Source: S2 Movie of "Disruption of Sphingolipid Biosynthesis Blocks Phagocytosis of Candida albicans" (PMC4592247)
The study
The authors manipulate sphingolipid synthesis in mouse phagocyte lines, with inhibitors (myriocin, fumonisin B1) or by CRISPR/Cas9 deletion of Sptlc2, a subunit of serine palmitoyltransferase, and test how the cells handle the fungus C. albicans and other particles.

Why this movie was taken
It is the control for a comparison with Sptlc2-deficient cells. Unmodified-pathway (control) DC2.4 dendritic cells stably express LifeAct-mCherry, which labels filamentous actin and is displayed in green. They were incubated with C. albicans expressing blue fluorescent protein, displayed in red. Live spinning-disk confocal imaging, 63x oil objective. Two stacked panels show the same field: a greyscale transmitted-light view on top, and the fluorescence overlay below. There are 110 frames. The movie's frame interval and scale are not stated, and no clock or scale bar is seen in the frames supplied; the related figure shows images at 30 s intervals.

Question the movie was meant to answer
When a control dendritic cell meets C. albicans, what do the cell surface and its F-actin do, where and when, and what becomes of the fungal cells?

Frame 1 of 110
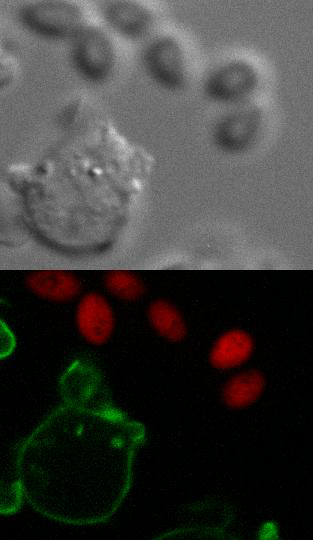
A dendritic cell catches fungi by pushing actin-driven ruffles and cups out from its plasma membrane. In phagocytes generally, receptors such as Dectin-1 bind fungal wall sugars, and the signal makes Arp2/3-branched actin push membrane around the particle. The actin then comes apart as the cup seals into a phagosome. Sphingolipids are part of that membrane, and this control, with its sphingolipid synthesis intact, sets the normal sequence against which Sptlc2-deficient cells can be judged.

At the start, no capture is visible. Six oval *C. albicans* cells, all in yeast form without hyphae, lie beyond the central dendritic cell with gaps between them and its surface. Their BFP fills them fairly evenly, as expected of intact cells.

The dendritic cell is already asymmetric. LifeAct marks a thin, smooth F-actin cortex around most of the rounded body, while the side facing the yeast carries dense F-actin at the base of its protrusions and a hollow, actin-edged lobe reaching toward the nearest yeast. Transmitted light shows the same side ruffled. The hollow lobe is probably a folded ruffle, perhaps one forming a macropinocytic cup, since it holds no BFP. One frame cannot say whether the cell is sensing the fungi or simply ruffling there.

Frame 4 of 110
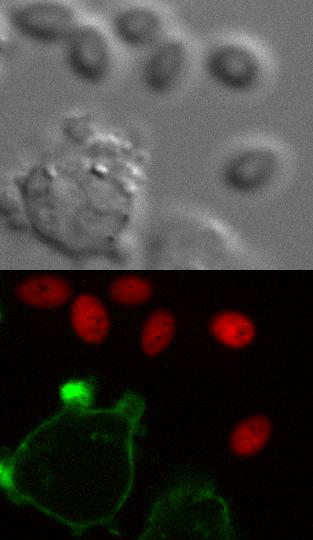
The dendritic cell keeps rebuilding its ruffles without touching a yeast, so this actin activity does not need fungal contact, although soluble fungal products could still stimulate it. The hollow lobe is remade from frame to frame: it carries a straight F-actin fold, then shrinks to a faint lobe with a small actin ring at its base, and finally becomes a compact, F-actin-dense knob. Probably Arp2/3-driven sheets are extending, folding back and collapsing. The ring would fit a small macropinocytic cup, but no vesicle is seen moving inward. A second rounded lobe grows at the cell's other upper corner, while the cortex between them stays thin.

The left flank goes through a similar change. A hollow, actin-edged lobe there opens into the cell body and then condenses into a dense F-actin cap, so it is probably another of this cell's own protrusions. A second dendritic cell spreads a ruffled edge into view below the yeast.

The *C. albicans* cells turn and drift, and the lower two separate. Yeast are non-motile, so these are loose cells moved by the medium, neither tethered nor captured.

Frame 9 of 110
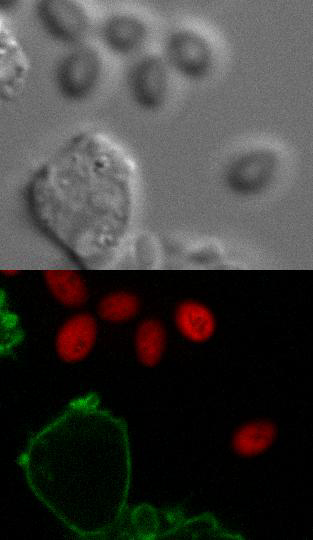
The central dendritic cell is withdrawing its ruffles without having caught anything. Its F-actin-dense knob flattens into a low patch, while the second lobe briefly condenses into an actin-rich spot and then sinks into the cortex. Transmitted light shows the once-ruffled side becoming smooth. Probably branched-actin assembly has dropped locally and the existing filaments are being disassembled, while the thin cortex persists and holds the cell's shape. The left-hand F-actin cap, very dense at first, also shrinks to a small knob with open medium beyond, as expected if it was this cell's own protrusion and not a contact with a neighbour.

The lower dendritic cell is more active: it raises thin, upright F-actin folds that collapse into a tuft, then shows a hollow, actin-edged lobe beside the central cell. This could be a curled ruffle or an open macropinocytic cup; it contains no BFP.

A third, ruffled dendritic cell enters near the upper yeasts. These drift closer together but remain free of every dendritic cell.

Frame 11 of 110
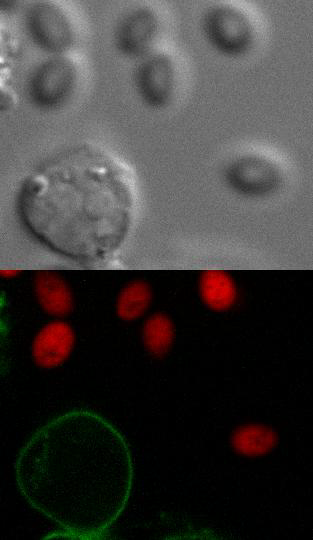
The central dendritic cell has rounded up and become quiescent: its last F-actin patch shrinks to a small point and is then absorbed, leaving a thin, nearly even cortex. With no branched-actin protrusions pulling corners out of the membrane, cortical tension probably draws the cell toward a sphere. Some ruffles may also have left the focal plane, but transmitted light shows the same rounder outline.

The left-hand knob opens into a small actin-edged loop, then disappears just as a round, refractile body becomes visible inside that edge, beside a faint patch of internal LifeAct. This could be a macropinosome of swallowed medium. An organelle coming into focus would look similar, and no BFP is inside.

The lower cell's hollow lobe is gone and its folds sink away, so that lobe was transient. F-actin stays dense only at the central cell's lower edge, probably where the two cells meet.

The yeasts still drift freely, uncaptured.

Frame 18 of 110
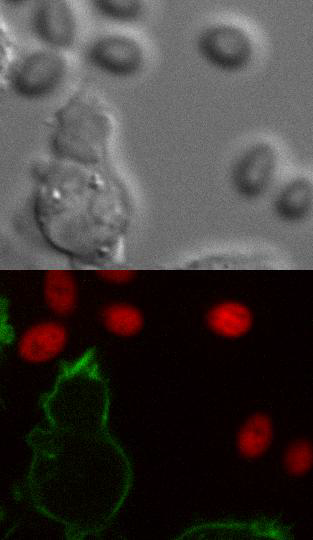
The central dendritic cell breaks out of its pause and sends a broad pseudopod toward the yeast cluster, so the rounding was a brief lull. A thin F-actin fold rises first from its upper-left cortex, on the side that had ruffled before, and collapses into a tuft. A faint veil then shows in transmitted light, and the lobe soon surges forward with dense, folded F-actin at its tip and only thin cortex along its flanks.

This distribution fits Arp2/3-driven assembly pushing the front; a pressure-driven bleb would usually start with little actin at its tip. The lobe's abrupt appearance may partly reflect the veil entering the focal plane. Cytoplasm fills the lobe, but the granules stay in the body behind a narrow neck, perhaps tightened by actomyosin.

The tip nearly reaches the nearest *C. albicans*, yet no F-actin cup has formed. Sensing of fungal products could guide this advance, but so could random exploration. The lower dendritic cell also brings a ruffled, actin-rich edge back into view.

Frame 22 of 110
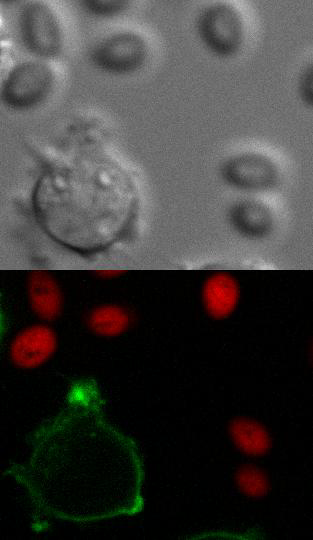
The dendritic cell takes its pseudopod back before it reaches a yeast, then spreads protrusive activity around its edge. The lobe shrinks quickly: F-actin first closes across its neck, encircling it, then the lobe breaks down into a small ring and a tuft that condenses into a bright knot. Actomyosin contraction probably helps pull it in, while local actin assembly keeps the knot dense.

The actin across the neck makes my earlier reading less secure: the lobe could have been a bleb rebuilding its cortex, or a ruffle curled around medium, rather than a cytoplasm-filled pseudopod.

Small actin-edged loops come and go on the left flank and underside. The round body then becomes angular, with a spike on its left and dense F-actin at its lower right corner. Activity on sides facing away from the nearest *C. albicans* favours exploratory ruffling over steady steering toward the fungi, which remain free and uncupped.

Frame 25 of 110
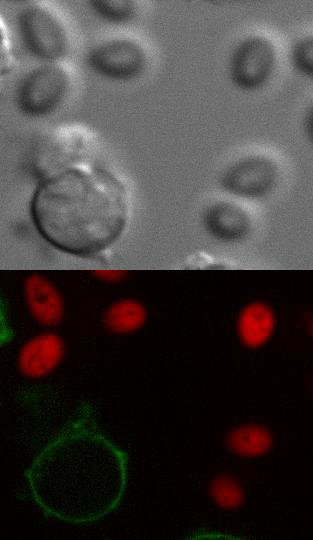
The dendritic cell moves its ruffling around the margin and then largely dismantles the F-actin at its equator, still without a catch. The F-actin knot first swells and loosens, then shrinks to a small tuft. Next to it a new lobe curls out on the upper left with a crescent of dense F-actin along its outer edge, while a weaker veil on the right flank rises and withdraws. This fits local switching of Arp2/3 assembly, with one site turning over as another starts.

By the end the crescent is gone and a thin cortex encircles a rounder body, studded with small actin points. Yet transmitted light still shows a thick, ruffled cap facing the yeast pair, over only faint, diffuse LifeAct. The cap has therefore probably moved out of the confocal plane rather than collapsed, and the lull does not mean the whole cell is quiet.

Two *C. albicans* drift close to this cap, but a gap remains and no F-actin cup forms.

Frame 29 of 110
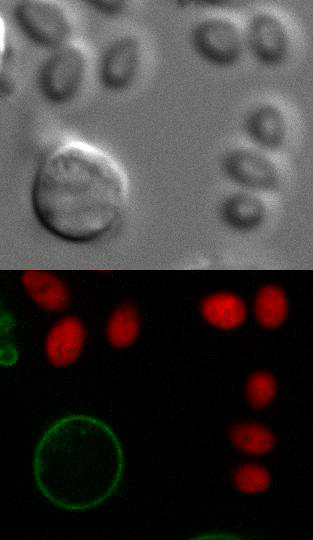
The dendritic cell rounds up a second time, and now the smooth state holds for several frames. The last cortical F-actin points and the small tuft on top fade first, leaving a thin, even ring of F-actin, as expected when cortical tension is no longer opposed by local Arp2/3-driven protrusion.

The ruffled cap outlasts this change. In transmitted light it throws up a horn and then a rounded lobe on the upper left, while a faint veil spreads at the lower right. Both subside, and the cap thins to a bright rim. Little LifeAct accompanies these movements, which supports ruffling outside the confocal plane, followed by a real decline in activity. A tiny internal LifeAct spot near the upper cortex could be actin on a vesicle, but it is too faint to identify.

The left-hand dendritic cell, in contrast, forms a small, BFP-free actin ring, perhaps a curled ruffle or macropinocytic cup. More *C. albicans* drift in and gather loosely, all still uncaptured. Small dark spots within their BFP are probably vacuoles.

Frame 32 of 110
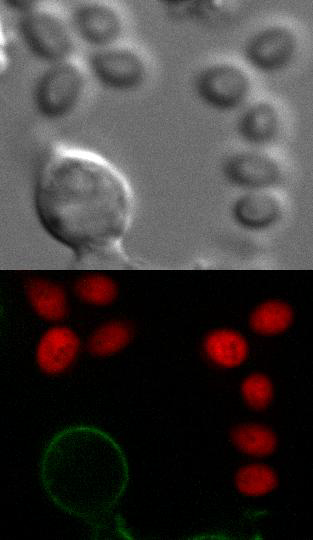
The dendritic cell ends its second lull by pushing a new protrusion out of its underside, toward the lower dendritic cell and away from the upper yeast cluster. Transmitted light shows a thin veil first at the lower right, which widens into a broad skirt while LifeAct still outlines an almost unbroken ring. Only then does F-actin appear in the extension, densest along its right edge, while the cortex thins where body and protrusion meet.

The veil probably began outside the confocal plane, so its actin need not have assembled late. Local Arp2/3 assembly, with the cortex loosening at the base, would fit; a bleb now gaining a cortex remains possible. Contact with the lower cell cannot be judged.

The upper-left ruffle rises into a knob and falls back without LifeAct. The lower cell probably raises a small F-actin fold near the lowest yeast. A fourth *C. albicans* joins the upper cluster, which drifts closer to the central cell, but no cup forms.

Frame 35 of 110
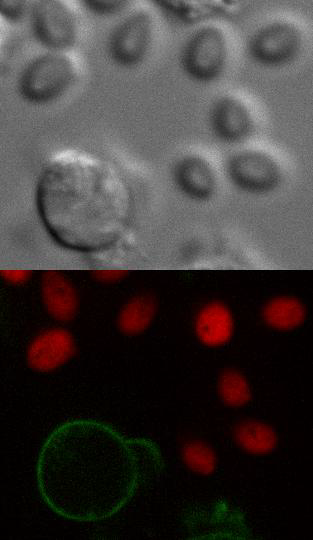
The dendritic cell takes back its lower protrusion and puts out a new lobe on its right flank, the third side to become active since it rounded up. The underside skirt shrinks to a small tuft of F-actin folds, then to a thin spike, and then leaves the LifeAct plane, although a little ruffled membrane remains there in transmitted light.

The new lobe appears within a single frame. A thin, curved F-actin edge bounds it, open on its lower side, while the body's cortex persists across its base. A bleb would look like this if membrane had lifted off and begun assembling a new cortex over the old one; a curled ruffle cut in cross-section is equally possible, and the faint, granule-free veil in transmitted light fits either.

The lobe faces a *C. albicans* that has drifted nearer, but a gap remains and no cup forms, so fungal guidance is unproven. The lower dendritic cell briefly forms a BFP-free F-actin ring, then raises a broader ruffled crest below this yeast.

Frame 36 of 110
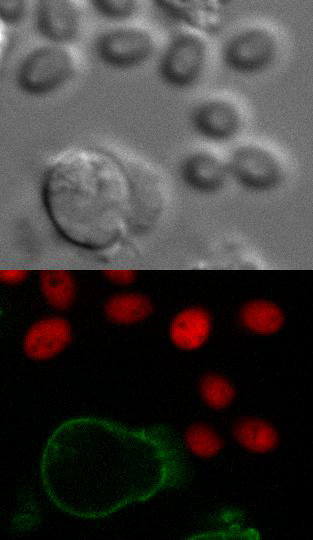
The dendritic cell turns its right-flank lobe into a broad, advancing front that nearly closes the gap to the nearest *C. albicans*. The advance is the cell's own: the front moves outward by about a third of the body's width in one frame, while this yeast, drifting like several above it, slides mostly along the front and not toward it. In the same frame the cortical F-actin across the lobe's base disappears and the continuous outline becomes pear-shaped. The lobe is therefore now probably open to the cell body, which makes a curled ruffle less likely than before. Granules still stop at the old body edge in transmitted light, so mostly clear cytoplasm has entered.

F-actin is patchy and dense along the new edge, with a diffuse LifeAct veil beyond it. A bleb whose old cortex has dissolved could start this way, but the veil suggests that Arp2/3-driven sheets now extend the front, probably cut obliquely by the focal plane.

The veil's faint margin comes very close to the yeast, but contact is unresolved, and no cup curves around it. The lower cell's crest flattens into an F-actin-dense edge with small knobs.

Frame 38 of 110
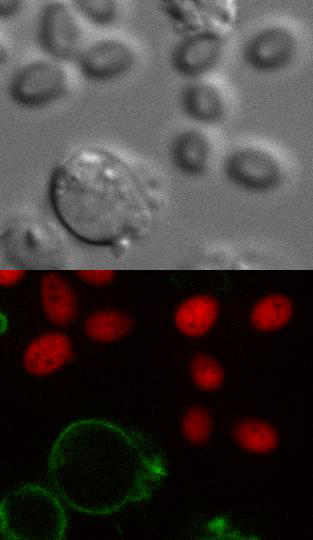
The dendritic cell gives up its front just short of the nearest *C. albicans*, so the near-approach did not become a capture. Within one frame the broad, pear-shaped front shrinks to a small F-actin peak with a thin spike below it, and the body rounds up again. Probably contraction of the cortical actomyosin drew the lobe's cytoplasm back while its actin network came apart.

The collapse does not silence the site. By the end F-actin has condensed into a dense, folded tuft with a faint LifeAct veil, and transmitted light shows small knobs there. This fits continued Arp2/3 assembly throwing slack membrane into ruffles. The yeast simply turns and drifts, so the front had not gripped it firmly.

At the lower left, faint patches and folds of F-actin round up into a smooth, BFP-free ring abutting the central cell and about two-thirds as wide. Transmitted light shows only a thin, poorly focused dome there, without a granular cell body, so the ring is probably a large lobe or bleb; which cell owns it is unresolved. The ruffled cell above seems to touch a *C. albicans* in transmitted light, but its LifeAct is barely detectable and no cup is seen; they may simply overlap at different depths.

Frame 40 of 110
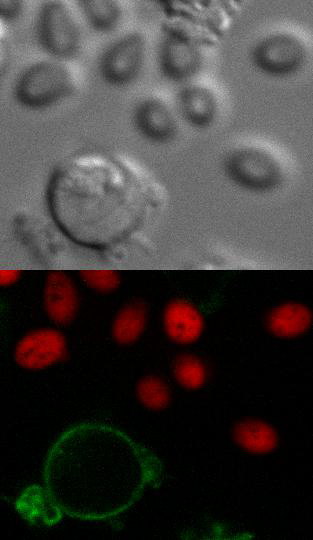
The dendritic cell winds down its failed front into small ruffles, while the ring at its lower left collapses into the most active surface in view. On the central cell, the F-actin tuft flattens into a row of points along the right flank. These give way to a small rounded lobe with diffuse LifeAct, and a tiny loop on the underside nearly vanishes. Arp2/3 assembly has probably become weak and local here, with the thin cortex again dominating the cell's shape.

The lower-left ring breaks into folds, with dense F-actin where it abuts the central cell, then shrinks to a compact cluster of BFP-free loops. So rapid a collapse fits a large lobe or bleb being retracted, its actin network condensing as the membrane crumples, although a focal shift could contribute. The cluster touches the central cortex, but whether it grows from it is not yet clear.

The *C. albicans* nearest the old front drifts away, confirming that it was never held. The ruffled cell above stays against its yeast, and faint LifeAct now appears beside it, making contact more plausible, but no cup encloses the yeast.

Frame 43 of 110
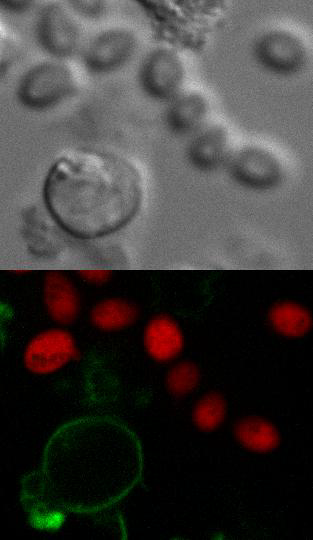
The dendritic cell finishes dismantling its failed right-hand front while a faint sheet of F-actin-bearing membrane appears between its upper side and the yeast. The small right-flank lobe first condenses into a dense F-actin spot, then pulls out as a pointed corner and flattens to a tiny spike on a thin cortex. This fits an actin network contracting as Arp2/3 assembly ends there.

The new veil grows from a short LifeAct streak to a broad, hollow patch, matched by a hazy shadow in transmitted light. A gap separates it from the cortex, so it is probably a ruffle joined to this cell outside the confocal plane, though another cell could own it. It approaches a *C. albicans*, but no cup forms.

The left-hand loops spread, then resolve into a thin ring beside a dense F-actin patch, both BFP-free. A thin F-actin fold, of uncertain ownership, also appears below the central cell. The yeast against the upper ruffled cell drifts away from it, so the contact I thought plausible was not a firm hold.

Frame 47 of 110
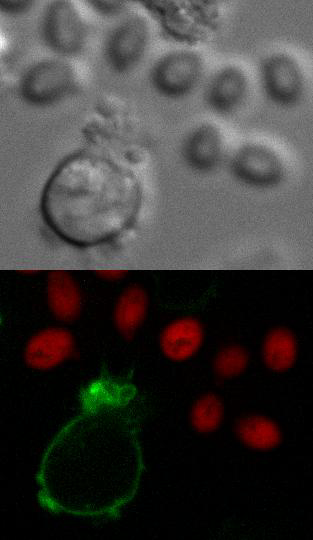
The dendritic cell throws a broad ruffle up between the nearest *C. albicans* cells, then gathers it back without a catch. The faint veil fans out over two frames, almost reaching the yeasts on either side, and LifeAct condenses into dense streaks within it. It then curls into a rounded lobe with a central F-actin fold, visible as a sharp-edged dome in transmitted light, and crumples into a tuft on the upper cortex. This attachment settles the veil's ownership in favour of the central cell. Probably an Arp2/3-driven sheet extended outside the focal plane, lost support and folded back. Two thin spikes, perhaps retraction fibres or filopodia, and a small BFP-free loop remain; the loop could be a macropinocytic cup.

The lower-left loops and the underside fold likewise shrink into knobs on this cell's cortex, so they too were probably its own ruffles. The cell is therefore protruding on at least three sides at once, not only toward the fungi.

The yeasts still turn and drift, without cups. One carries a small BFP-filled bump, possibly a bud.

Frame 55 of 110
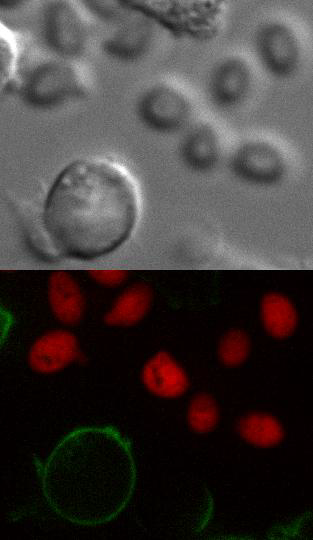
The dendritic cell makes one more burst of ruffling, then rounds up for a third time without a catch. F-actin spreads along its upper cortex with a spike toward the nearest yeast, while an actin-edged lobe bulges from the right flank. The lobe vanishes first; the upper band then contracts to a tuft and finally a thin patch. Arp2/3 assembly has probably stopped site by site, leaving cortical tension to round the body.

The lull is again incomplete. Transmitted light shows a membrane skirt spreading at the lower left, with only a small LifeAct flap nearby, so most of it probably lies outside the focal plane. Refractile vesicles now show beneath the upper cortex; they could be macropinosomes, but none was seen forming.

The *C. albicans* are changing too: two more show BFP-filled pointed ends, probably buds or early germ tubes, though rotation could have exposed existing ones. All remain uncupped.

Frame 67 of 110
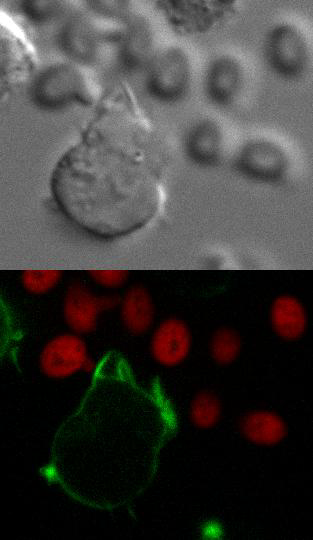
The dendritic cell breaks out of its third lull by polarising and moving its whole body toward the fungi, rather than ruffling in place. The smooth cortex first holds while BFP-free loops flare and fade at the lower left. A diffuse LifeAct veil then erupts on the upper right, the body widens behind it, and the veil condenses into dense tufts. Finally a broad lobe pushes up between the yeasts with folded F-actin at its tip. Textured cytoplasm fills it and the rear edge advances, so this is probably a true pseudopod driven by Arp2/3 assembly, with actomyosin drawing in the rear, where a compact F-actin knob and thin spikes, perhaps retraction fibres, remain.

The tip nearly touches the BFP-filled outgrowth of one *C. albicans*, but contact is unresolved and no cup forms. That outgrowth is now a distinct bud or early germ tube, and a yeast above shows another faint process. The two pointed ends I noted last time look rounded again, so rotation probably affected those shapes.

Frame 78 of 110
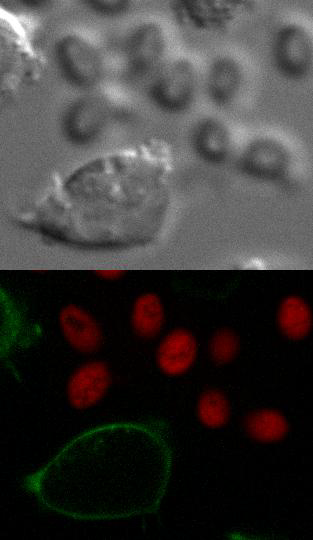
The dendritic cell gives up its advance on the fungi and extends in the opposite direction. Its upper pseudopod first narrows to a weak F-actin peak at the BFP-filled outgrowth of the nearest *C. albicans*, then withdraws into a round body. As it pulls back, that yeast and the one beside it shift toward the dendritic cell by about half a yeast length, while the other nearby yeasts hardly move. This favours a brief tether through the outgrowth over general drift, although a direct attachment is not resolved and neither yeast gets a cup. The advance I called whole-body movement therefore did not become sustained migration.

A skirt then forms at the lower left and becomes a broad lobe open to the body, bounded by a thin F-actin edge. It shrinks to an F-actin-dense knob, while transmitted light shows its membrane wrinkling, which probably reflects actomyosin contraction. The upper ruffles persist mostly outside the LifeAct plane, above small internal LifeAct spots that may be actin-coated vesicles.

The fungi then barely move, perhaps because they have settled. The outgrowth leaves the BFP plane, but its faint transmitted-light shadow suggests it rotated rather than disappeared.

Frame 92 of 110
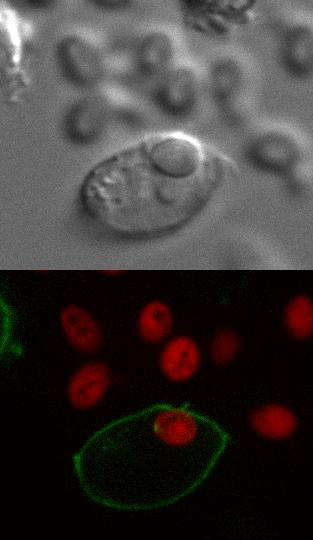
The dendritic cell finally captures a *C. albicans*, going from a bare approach to an apparently internalised yeast within a few frames. Its lower-left lobe first extends once more, with folded F-actin, then shrinks. On the opposite side a thin sheet reaches between the two right-hand yeasts, and F-actin appears where it meets one of them (frames 84-85). That F-actin becomes a dense cup, at first under the near side only, then climbing both flanks until LifeAct almost encircles the yeast (88-89), still thickest at the base. The restriction to the contact zone fits receptor signalling, perhaps through Dectin-1, driving local Arp2/3 assembly; the ruffles seen earlier formed without such contact.

By frame 90 most of the cup's actin is gone and the yeast lies inside the body under a thin cortex. Cup actin probably disassembled as the phagosome closed, as in other phagocytes, where large particles need that disassembly to be taken in (PMC4634337); sealing is not resolved here. Engulfment also moves both partners: the body first flows forward over the yeast, then the yeast is carried back into it. F-actin condenses into a rear knob, brightest at 89-90, and then fades, suggesting actomyosin retraction. A small LifeAct patch on one side of the yeast may be residual or renewed phagosomal actin. BFP still fills the yeast, so no killing is evident. The neighbouring yeast, although close to the pseudopod, is left outside.

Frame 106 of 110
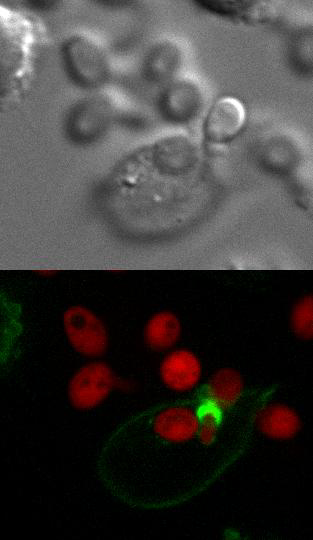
The dendritic cell keeps hunting after its first catch and takes hold of a second *C. albicans* by its outgrowth. Thin, actin-edged lobes first sweep toward the right-hand yeast and withdraw, while a shallow F-actin cup cradles the underside of the yeast above, then collapses to a knot. That yeast is never displaced, so this contact did not become a grip. Early contact can therefore abort, perhaps when too few receptors engage.

A diffuse LifeAct veil next reaches another yeast, and F-actin gathers at the contact. F-actin then becomes the densest seen in the movie: a solid collar around the outgrowth, with thin arms reaching part-way along the mother cell (frames 102-103). The arms fade, so the mother is not enclosed at this stage. The yeast is meanwhile drawn inward by about its own length while its neighbours stay put, so the grip bears load. By the end an intense F-actin crescent lies between the mother cell, still outside, and a slim BFP-filled piece within the dendritic cell's outline, probably its bud or germ tube. Similar actin cuffs form around partly engulfed hyphae in macrophages (PMC5897098).

The first yeast stays inside with its BFP intact. The LifeAct patch beside it faded, favouring residual phagosomal actin. The cortex dims too, though defocus may contribute.

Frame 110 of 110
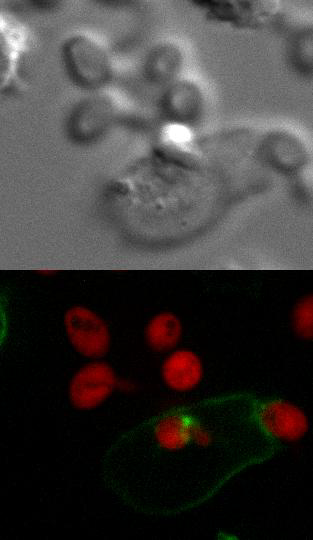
The dendritic cell works on two catches at once: the actin cuff around the second *C. albicans* breaks up in the focal plane while a cup forms on a third. The F-actin crescent first appears as a ring around the slim BFP-filled bud or germ tube, then as fragments that nearly disappear. The mother cell leaves the BFP plane as a bright refractile body over the dendritic cell's upper edge, so it has probably tilted upright rather than been internalised. That tilt could make the cuff appear as a ring, and could also carry the cuff out of the plane. Real disassembly, as around the first yeast, is the other explanation. In macrophages, the cuffs on partly engulfed hyphae persist for more than an hour (PMC5897098), so a fading cuff would suggest that this hold is changing, not simply stalled.

On the right, a curled lobe sweeps over the neighbouring yeast, F-actin gathers at the contact and reaches about half-way around it, and the body widens behind it. The cup then thins to a weak rim without enclosing this yeast, so capture remains undecided.

The first yeast stays inside and BFP-filled. Its smaller profile probably reflects turning, not digestion.

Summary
A dendritic cell catches *C. albicans* by repeatedly pushing out F-actin-rich membrane, then building a cup where it touches a yeast. Cup assembly is probably receptor-triggered and Arp2/3-driven. No clock is shown, so times are frame numbers.

Through frame 78 the cell explored without a catch. It raised ruffles and lobes on several sides (frames 1, 18-22, 32-38), fell just short of a yeast at frame 36, and rounded up with a thin, even cortex near frames 11, 29 and 55. It then reached toward the fungi (about 67) and withdrew, perhaps briefly tugging one by its outgrowth (69-72).

At frames 84-85 a thin pseudopod reached one yeast. A dense F-actin cup formed under its near side (86), almost encircled it (88-89) and was largely gone by 90, with the yeast then inside the cell outline. Between 96 and 99 a shallow cup on another yeast collapsed. From 100 the cell gripped a second yeast by its outgrowth, with an intense F-actin collar (102-103), and drew it in by about a yeast length. By frame 110 F-actin touched a third, not enclosed. The internal yeast kept its BFP.

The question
Partly answered. Before firm contact, F-actin forms a thin cortex with ruffles that come and go around the margin (frames 1-83). At firm contact it concentrates in a cup that spreads from the near side around the yeast, then mostly disappears as the yeast enters (84-92). A collar forms at an outgrowth (102-110), and a cup begins on a third yeast (107-110). One yeast appears internalised, one is probably partly engulfed, one is undecided, and most stay free.

The confocal plane and transmitted light do not prove phagosome sealing, and fungal killing is not seen. One cell cannot give a capture rate. In the sampled frames of the paper's Sptlc2-deficient movie, a cell touches many fungi, with F-actin at some contacts, but no yeast is clearly inside its outline. That contrast suggests a defect in uptake, but one cell per condition cannot establish it.

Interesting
1. The cell held a yeast by its BFP-filled outgrowth while F-actin formed a collar, a crescent, then a ring, and fragmented (102-110). This could be an actin cuff gripping a fungus too long to enclose at once. Cuffs on hyphae in macrophages last over an hour (PMC5897098), so its early loss here is odd: the cuff may have disassembled or tilted out of the plane. Moderately sure of the grip, unsure of the loss. Test with 3D imaging, an outside-only fungal stain, and yeast-locked versus hyphal strains.

2. A shallow cup collapsed without moving its yeast (96-99). Cup formation may need a threshold of receptor engagement to continue. Moderately sure of the collapse, unsure of the cause. Test by imaging a Dectin-1 or Syk reporter while varying exposed β-glucan or blocking Dectin-1.

3. Ruffling alternated with rounding before any catch (near 11, 29 and 55). Protrusion and cortical tension may compete in an excitable actin system. Fairly sure of the lulls at the equator, though ruffles sometimes persisted outside the plane; the mechanism is a guess. Test with volumetric imaging without fungi, membrane and myosin reporters, and Arp2/3 or myosin II inhibitors, which would also help separate ruffles from blebs.

